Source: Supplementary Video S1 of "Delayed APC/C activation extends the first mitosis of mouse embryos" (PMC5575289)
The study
The authors inject mouse zygotes and 2-cell embryos with mRNAs encoding fluorescently tagged cell-cycle proteins, film them through the first or second embryonic division, and test how the ubiquitin ligase APC/C, which targets cyclins for degradation, is regulated there.

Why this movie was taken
It is part of the basic description of cyclin A2 behaviour. It shows one representative zygote (F1 C57Bl6 x CBA) injected with cyclin A2-YFP mRNA and filmed over the 1- to 2-cell transition; no inhibitor is mentioned. Left panel: cyclin A2-YFP (grey; brightness reports the tagged protein). Right panel: bright field (BF) of the same embryo. Both are single-plane images. The printed clock is in hours:minutes, with zero at nuclear envelope breakdown (NEBD); it runs from -2:06 to 8:17 over 90 frames, so about 7 min per frame. Imaged at 37.5 °C. No scale bar is visible in the frames seen.

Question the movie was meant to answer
Where in the embryo is cyclin A2-YFP, and how do its location and level change over time relative to NEBD and division?

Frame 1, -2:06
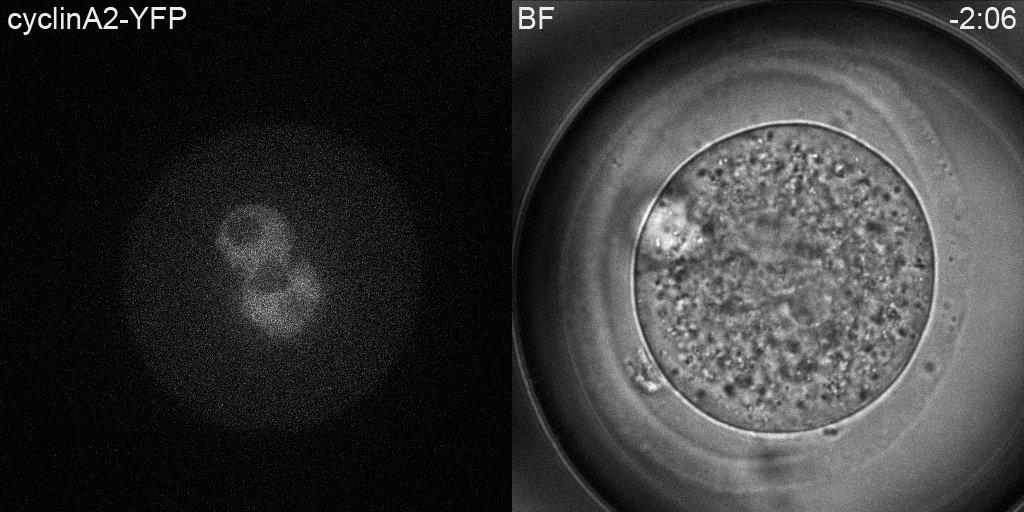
The one-cell mouse embryo still keeps its maternal and paternal genomes in two separate pronuclei, and it is holding cyclin A2 inside both of them about two hours before their envelopes break down. Cyclin A2-YFP is clearly more concentrated in the two adjoining pronuclei near the cell centre than in the faintly labelled cytoplasm, so the envelopes are intact and import outweighs export. The rounded areas poor in cyclin within the pronuclei are probably nucleolus precursor bodies, the compact nucleoli typical of zygotes. Bright field shows a single round, uncleaved cell inside its zona, with granular cytoplasm and probable polar body material at its edge. Pronuclei this close together, at this time, suggest G2, though no DNA marker confirms that.

In other cells, cyclin A2 activates CDK2 and CDK1 to support DNA replication and mitotic entry, and APC/C then ubiquitinates it for proteasomal destruction, typically from soon after NEBD, earlier than cyclin B1. Because the reporter is translated from injected mRNA, its level reflects the balance between synthesis and destruction. The movie will test where cyclin A2 goes once the envelopes open, when its loss begins relative to NEBD and cleavage, and whether it returns in the daughter nuclei.

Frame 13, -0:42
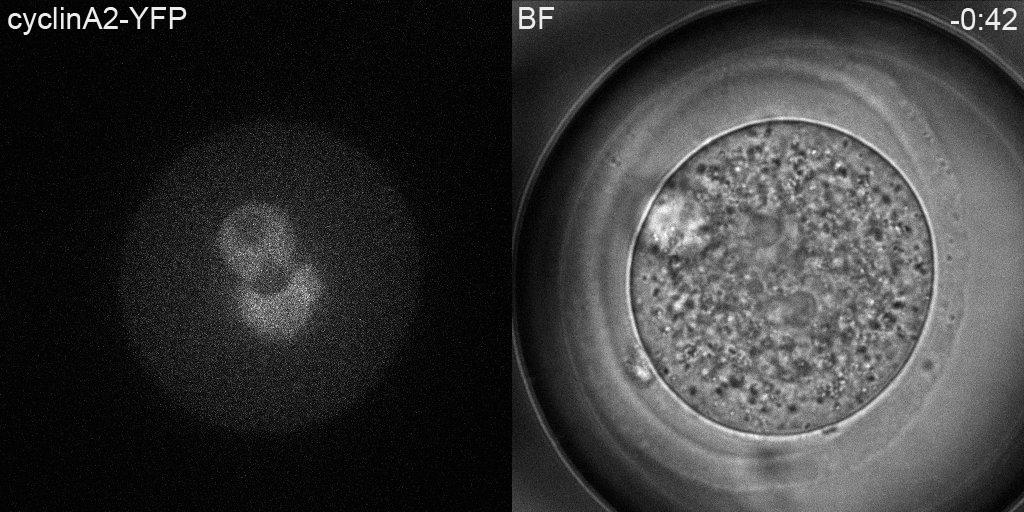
The zygote is still in interphase, probably late G2, and cyclin A2 supply keeps slightly ahead of loss. Over these 84 minutes cyclin A2-YFP rises gradually and modestly in both pronuclei and the cytoplasm, with no sudden step or fall. Ongoing translation of the injected mRNA, with little destruction by APC/C, would explain this, although the reporter cannot show how fast the endogenous protein accumulates.

Both pronuclei remain adjoining and well above the cytoplasm in cyclin A2, so their envelopes still maintain the nuclear-cytoplasmic difference 42 minutes before NEBD. The cyclin-poor area in one pronucleus, distinct until about -0:56, is fainter now. Its nucleolus precursor body may be starting to disassemble, as nucleoli do before mitosis in other cells, but in a single plane it may simply have moved out of focus; the other pronucleus keeps its cyclin-poor area. The cell stays round and uncleaved.

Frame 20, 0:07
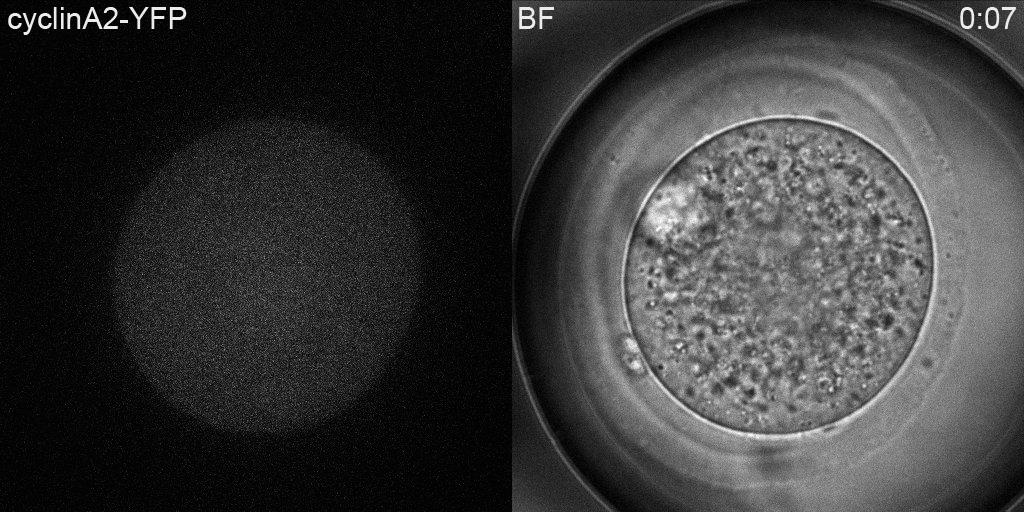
The zygote enters mitosis, and its two pronuclei release cyclin A2 into the common cytoplasm, one ahead of the other. The pronucleus whose cyclin-poor area was fading begins to dim at about -0:35 to -0:28 and has lost nearly a fifth of its cyclin A2-YFP by -0:14. Its neighbour stays level until -0:21, then also dims. Both drop sharply by -0:07 while keeping their outlines, and by 0:00 the signal is nearly uniform.

The edge of the early pronucleus stays as sharp as before while it dims, so a focus shift is an unlikely cause. Either its envelope leaks first, probably as CDK1 activity dismantles nuclear pores and lamina, or it exports cyclin A2 sooner. In human cells cyclin A2 already appears in the cytoplasm from the S/G2 border (PMC7812317), so release need not wait for rupture.

This is mainly redistribution: the cytoplasm brightens by about a fifth between -0:28 and 0:07, while the total in this plane stays almost constant, so no net destruction is evident yet. Because pronuclei occupy little of the egg's volume, their contents dilute greatly.

The cyclin-poor area in the early pronucleus keeps losing contrast as the signal falls, and the nucleolus precursor bodies lose definition in bright field before NEBD, consistent with prophase disassembly. The cell remains uncleaved.

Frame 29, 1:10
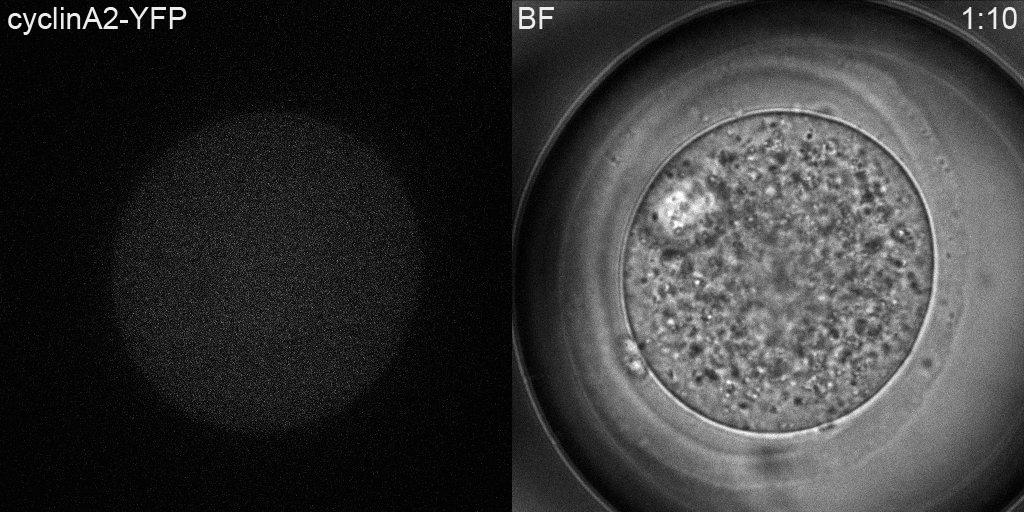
The zygote now destroys cyclin A2 faster than it makes it, but only after a pause of about half an hour. Cyclin A2-YFP holds level across the cytoplasm from 0:07 to about 0:28, dips by 0:35, and by 1:10 has fallen to about three quarters of its level at NEBD. Redistribution cannot explain this, since the pronuclear pool had already mixed in by 0:00. Bleaching is an unlikely main cause, because the signal rose before NEBD, presumably under the same illumination.

The likely agent is APC/C with its activator Cdc20. In human cells it ubiquitinates cyclin A2 in prometaphase, about 30 minutes ahead of cyclin B1, even while the spindle checkpoint restrains it toward cyclin B1 (PMC6712056). Because cyclin A2 can escape that checkpoint, its delayed loss here suggests that APC/C itself becomes active late in this first mitosis; continuing translation or a large injected pool could also hide early destruction.

Granular organelles stay sparse in the cell centre, where a spindle is probably assembling, but chromosomes and microtubules are unlabelled, so the mitotic stage is uncertain. Cyclin A2 shows no visible enrichment there. The cell remains round, with no furrow.

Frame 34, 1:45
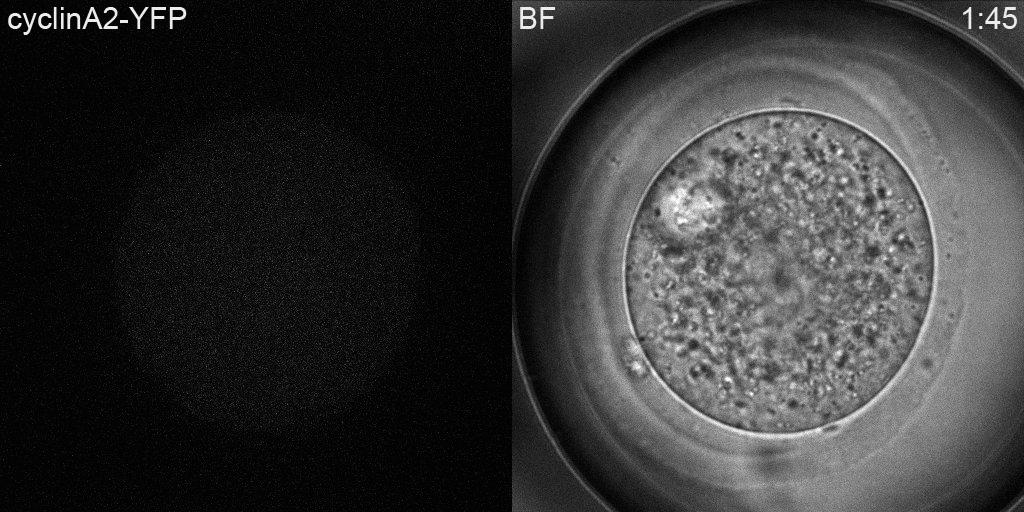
The zygote has destroyed about two thirds of its cyclin A2 without yet dividing, and the loss speeds up. Cyclin A2-YFP falls from about three quarters of its NEBD level at 1:10 to one third at 1:45, losing a growing fraction of what remains in each interval, with no region visibly clearing first. Such an even loss fits APC/C-Cdc20 and proteasomes acting on a freely mixing pool, although diffusion would hide any local site of destruction, for example at the spindle. The acceleration fits rising APC/C activity, or a destruction system that was saturated while cyclin was abundant. If the injected mRNA is still translated, destruction must now exceed synthesis by a widening margin relative to what is left.

The loss, spread over more than an hour, is slow compared with somatic cells, where cyclin A2 is typically gone within tens of minutes of NEBD; the late start accounts for part of the difference, and a large or overexpressed pool could add to it. The cell remains round and unfurrowed, and its centre stays sparse in granules, as expected around a spindle. It is therefore probably still in metaphase or close to it. Cyclin B1 is not labelled here; in the study's companion zygote it is already falling before the chromosomes separate, so CDK1 activity may be declining too.

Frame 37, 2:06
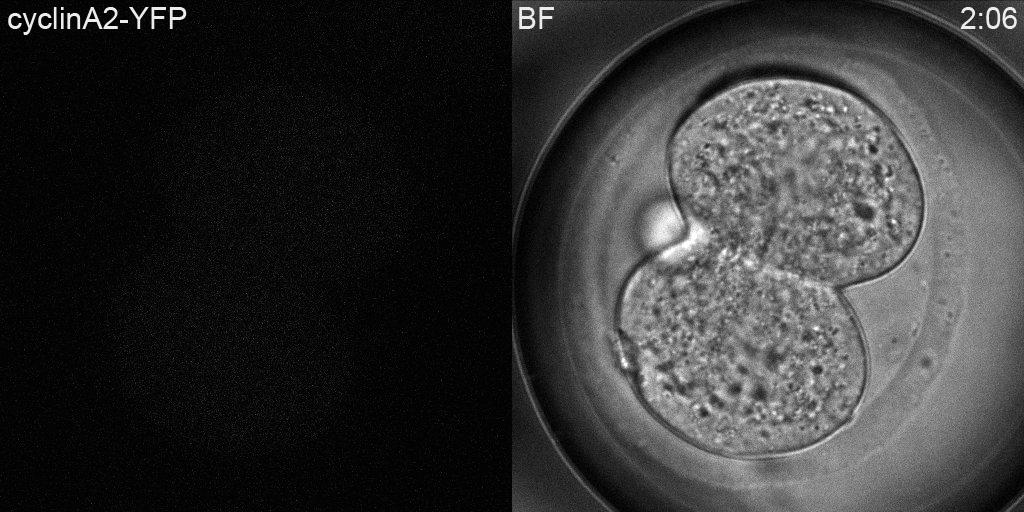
The zygote exits mitosis and cleaves into two cells of similar size, with about one sixth of its NEBD-level cyclin A2 left. It is still round at 1:52, elongated by 1:59 and deeply furrowed by 2:06, so the ingression takes only about one frame interval. A boundary already spans the furrow plane, but whether a cytoplasmic bridge persists cannot be seen.

Anaphase probably began shortly before the elongation, as APC/C-Cdc20 destroyed securin and cyclin B1 and CDK1 activity fell. The spindle midzone would then activate RhoA at the equator, driving an actomyosin ring; none of these is labelled.

Cyclin A2-YFP continues to decline through elongation and furrowing, but more slowly in absolute terms, and it is equally dim in both daughters with no nuclear accumulation. Most of its destruction therefore preceded visible division, separating it from the furrowing itself.

The bright material near the cell edge now lies in the cleft, outside the daughters, which supports its being a polar body that overlay the zygote.

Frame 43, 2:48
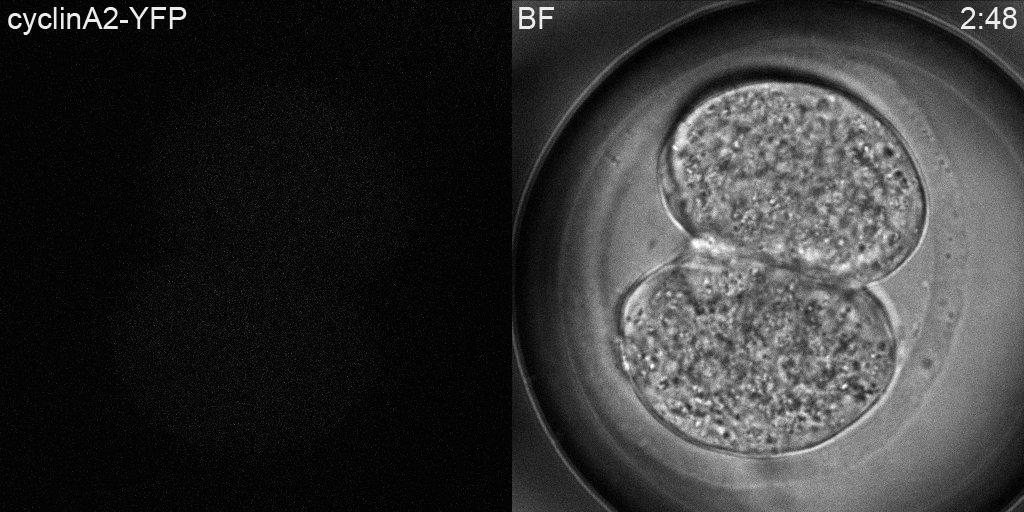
The two daughter cells leave mitosis, and their cyclin A2 balance turns from net loss to net gain. Cyclin A2-YFP reaches its minimum at about 2:20, near one sixth of its NEBD level, then climbs in both cells alike, to about a fifth above that minimum by 2:48. The change is small and easily missed by eye, but it builds over several frames against a steady background. It shows that the injected mRNA is still being translated, so the low level reflects destruction rather than exhausted supply. APC/C-driven destruction has probably weakened enough for synthesis to overtake it; because YFP needs time to become fluorescent, that crossover may be earlier than the visible rise. In somatic cells Cdh1 takes over from Cdc20 at mitotic exit, but this movie cannot tell which activator works here.

The rise is cytoplasmic, with no nuclear accumulation yet. Nuclei have probably begun to reform, but none is distinct in bright field, so the absence could mean little import, no nucleus in this plane, or both.

The daughters remain separate and become flatter ovals along their shared boundary, most clearly by 2:20, as expected when cortical tension relaxes after cytokinesis. The probable polar body loses its distinct outline in the cleft, likely shifting out of focus or between the cells.

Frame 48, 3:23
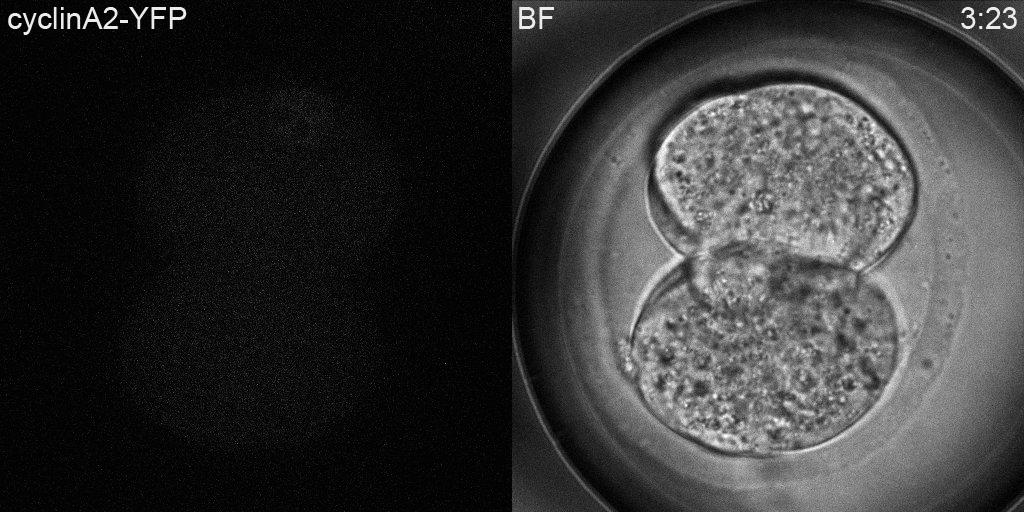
At least one daughter cell has rebuilt a nucleus that can import protein, and it begins to concentrate cyclin A2 there. A faint patch of cyclin A2-YFP appears in one daughter, hinted at from about 2:55 and plain by 3:16–3:23, when it is some 40% brighter than the cytoplasm around it. A darker interior may be a nucleolus precursor body. The patch lies near the pole away from the cleavage plane, where anaphase would have carried that chromosome set. The other daughter shows no such patch; its nucleus may lie outside this plane or lag behind.

The nucleus fills against a rising background: the cytoplasm of both daughters gains nearly half again between 2:48 and 3:23. Import alone would drain the cytoplasm, so new synthesis is outpacing destruction in both cells, probably because APC/C activity has fallen. Overall cyclin recovery therefore precedes detectable nuclear accumulation and does not depend on it.

The daughters stay separate but shift against each other, and a rounded granular body, possibly the polar body or an overlapping cell edge, shows again at their boundary.

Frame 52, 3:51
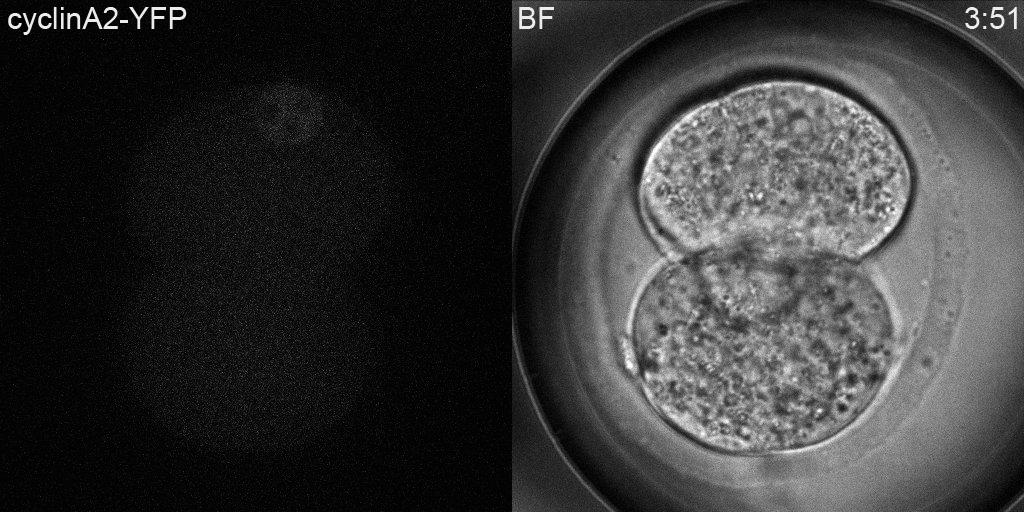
The daughter's nucleus is now clearly import-competent and keeps gaining cyclin A2. Cyclin A2-YFP there strengthens gradually from 3:30 to 3:51 into a rounded, bounded area with darker spots inside. These are probably nucleolus precursor bodies that exclude the protein, and bright field shows small round profiles at the same place near the outer pole. The envelope has therefore sealed, and import exceeds export and nuclear loss.

The surrounding cytoplasm does not drain as the nucleus fills: it brightens by about a third between 3:23 and 3:51, equally in both daughters. The cells are therefore making cyclin A2 faster than they destroy it. The nucleus gains faster still, so its lead over the cytoplasm grows, showing that import is concentrating newly made protein rather than only gathering leftovers. Falling APC/C activity would explain the net gain, but the movie does not report it directly.

The sister still shows no nuclear signal; since its cytoplasm recovers just as fast, its nucleus is more likely out of focus than the cell delayed. Both cells stay uncleaved and closely apposed, consistent with early interphase.

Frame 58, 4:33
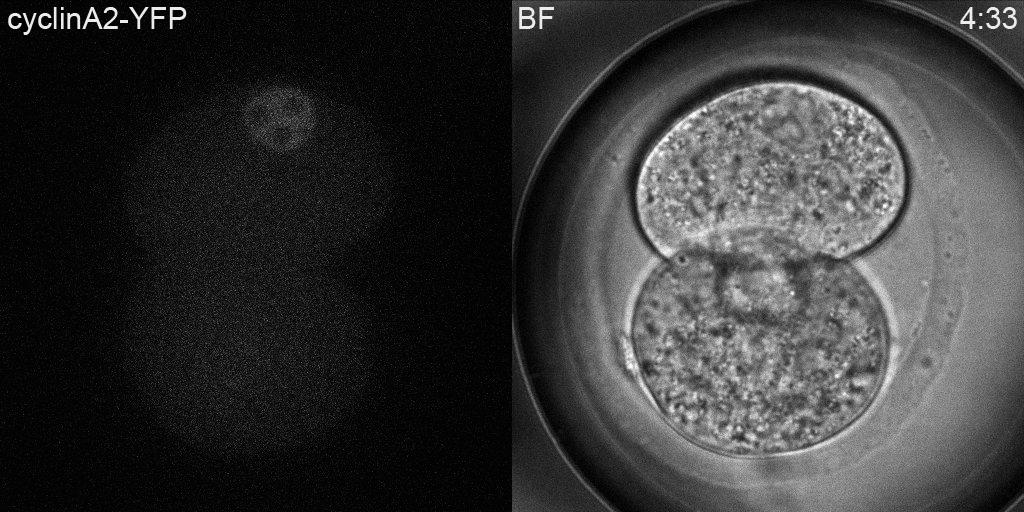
The daughter's nucleus is growing while it concentrates cyclin A2, so its total cyclin A2 is rising faster than brightness alone suggests. From 3:51 to 4:33 its cyclin A2-YFP brightens by about two thirds, and its section widens by roughly a tenth in diameter and gains a sharper rim. Sustained import probably drives both the filling and the swelling, as chromatin decondenses and the envelope expands, though a small focus shift could also widen the section. Several cyclin-poor spots are now distinct, consistent with multiple nucleolus precursor bodies, with matching rounded profiles in bright field.

The cytoplasm of both cells brightens by about 40% over the same interval, so net synthesis, not a one-time import of residual cyclin, supplies the nucleus. In other work, mouse 2-cell embryos enter S phase within a couple of hours of cleavage, so this cell may be replicating DNA, where cyclin A2-CDK2 would act; no replication marker tests this.

The sister still shows no distinct nucleus in this plane, and neither cell shows any sign of division.

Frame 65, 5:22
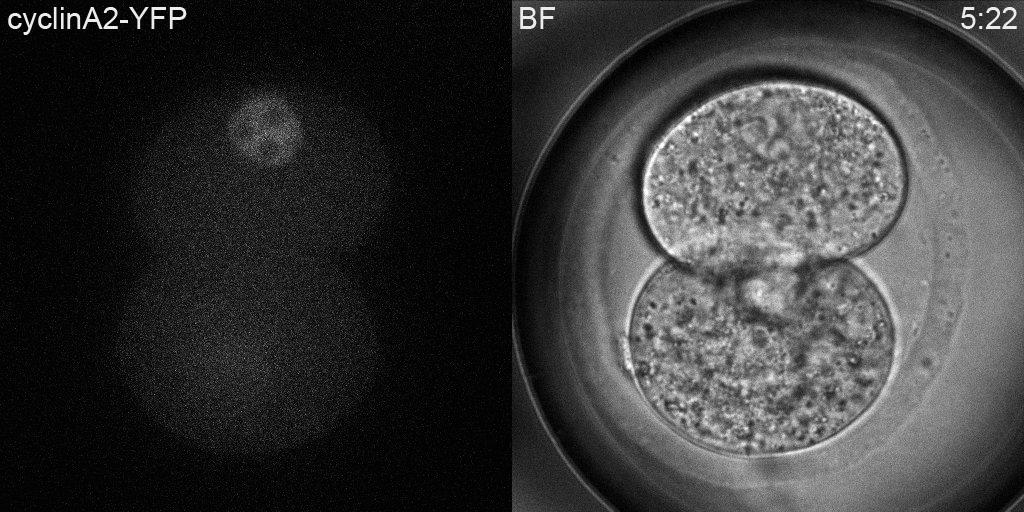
The daughters keep accumulating cyclin A2 in nucleus and cytoplasm together, so they are still making more than they destroy. From 4:33 to 5:22 cyclin A2-YFP rises by nearly half in the distinct nucleus and by about a third in the cytoplasm of both cells, at much the same pace as over the previous hour. Such a steady climb fits constant translation of the injected mRNA with little destruction, most simply because APC/C activity has stayed low.

The nucleus enlarges little now, so its gain is mostly in concentration, and its ratio to the cytoplasm levels off by about 5:08–5:22. Import and export have probably come into balance, with the nucleus now tracking the growing total. It shifts slightly inward from the outer pole, perhaps by cytoskeletal centring, and its probable nucleolus precursor bodies still exclude cyclin as they rearrange or pass through focus.

The sister develops a broad, edgeless glow, faint by about 4:47–5:01 and clearer at 5:22. This is probably its own cyclin-filled nucleus lying out of focus, which would make the earlier absence a matter of plane rather than failed nuclear assembly.

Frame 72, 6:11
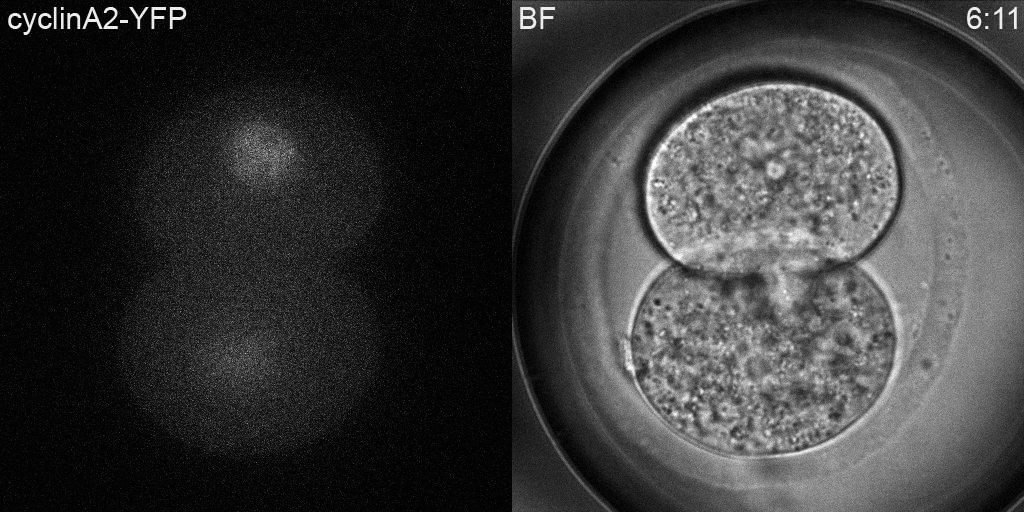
Both daughters now appear to hold cyclin A2 in a nucleus, which supports the reading that the sister's nucleus had assembled but lay outside this plane. Between 5:36 and 6:11 the sister's glow becomes brighter and more compact well inside the cell. It still lacks a rim or nucleolar gaps, so the nucleus is probably moving toward the plane while it fills, and these two effects cannot be separated.

The first daughter's nucleus keeps drifting inward from the outer pole, probably moved by the cytoskeleton toward the cell centre. From about 5:57 its edge and cyclin-poor spots blur, while the rounded profiles there in bright field rearrange. It is probably leaving the focal plane rather than losing its envelope, since cyclin A2-YFP stays concentrated at about three times the cytoplasmic level and the cytoplasm shows no jump like that at NEBD. Its brightness is therefore a poorer measure of cyclin level now.

The cytoplasm of both cells is about a fifth brighter than at 5:22, a steady gain only a little slower than before, so interphase synthesis still exceeds destruction.

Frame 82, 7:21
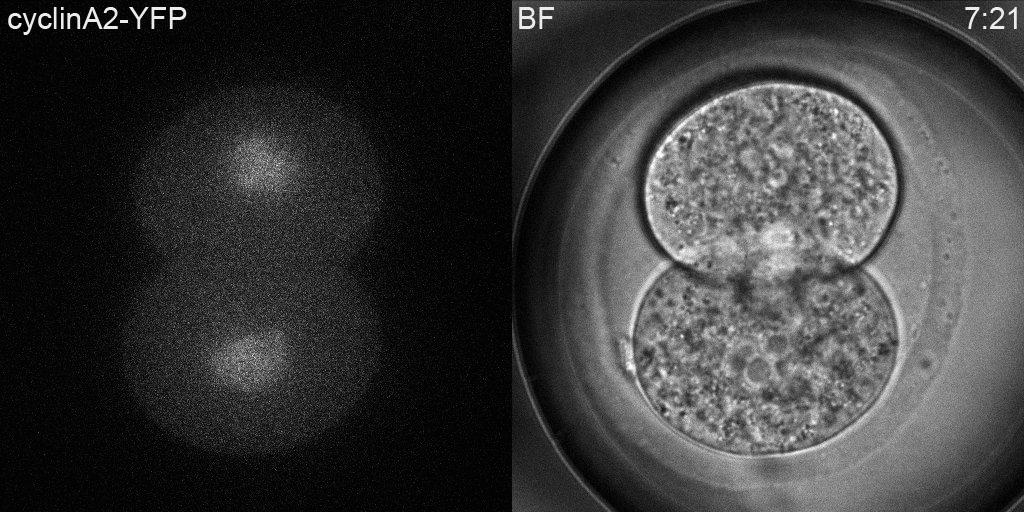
The second daughter also has an assembled, import-competent nucleus, which settles the doubt about its late appearance. Its broad cyclin A2-YFP glow sharpens gradually from 6:25 and by 7:00–7:21 is a compact, bounded area about as bright as its sister's. A round profile, probably a nucleolus precursor body, emerges at the same place in bright field from about 6:46, with others beside it by 7:21. Because this structure comes into focus along with the cyclin signal, much of the brightening is probably the nucleus entering the plane, so it does not measure import rate.

The first daughter's nucleus gains about a fifth in cyclin A2, roughly in step with its cytoplasm, and its edge stays blurred, as expected if it lies partly out of focus. The cytoplasm of both cells is nearly a quarter brighter than at 6:11 and has now passed the level it had just after NEBD, when the pronuclear pool had mixed in. The 2-cell embryo has therefore replaced all the cyclin A2 reporter that mitosis removed, so synthesis still outpaces APC/C-driven destruction. Both nuclei retain cyclin A2 well above the cytoplasm, and neither cell shows signs of mitotic entry, consistent with continuing interphase.

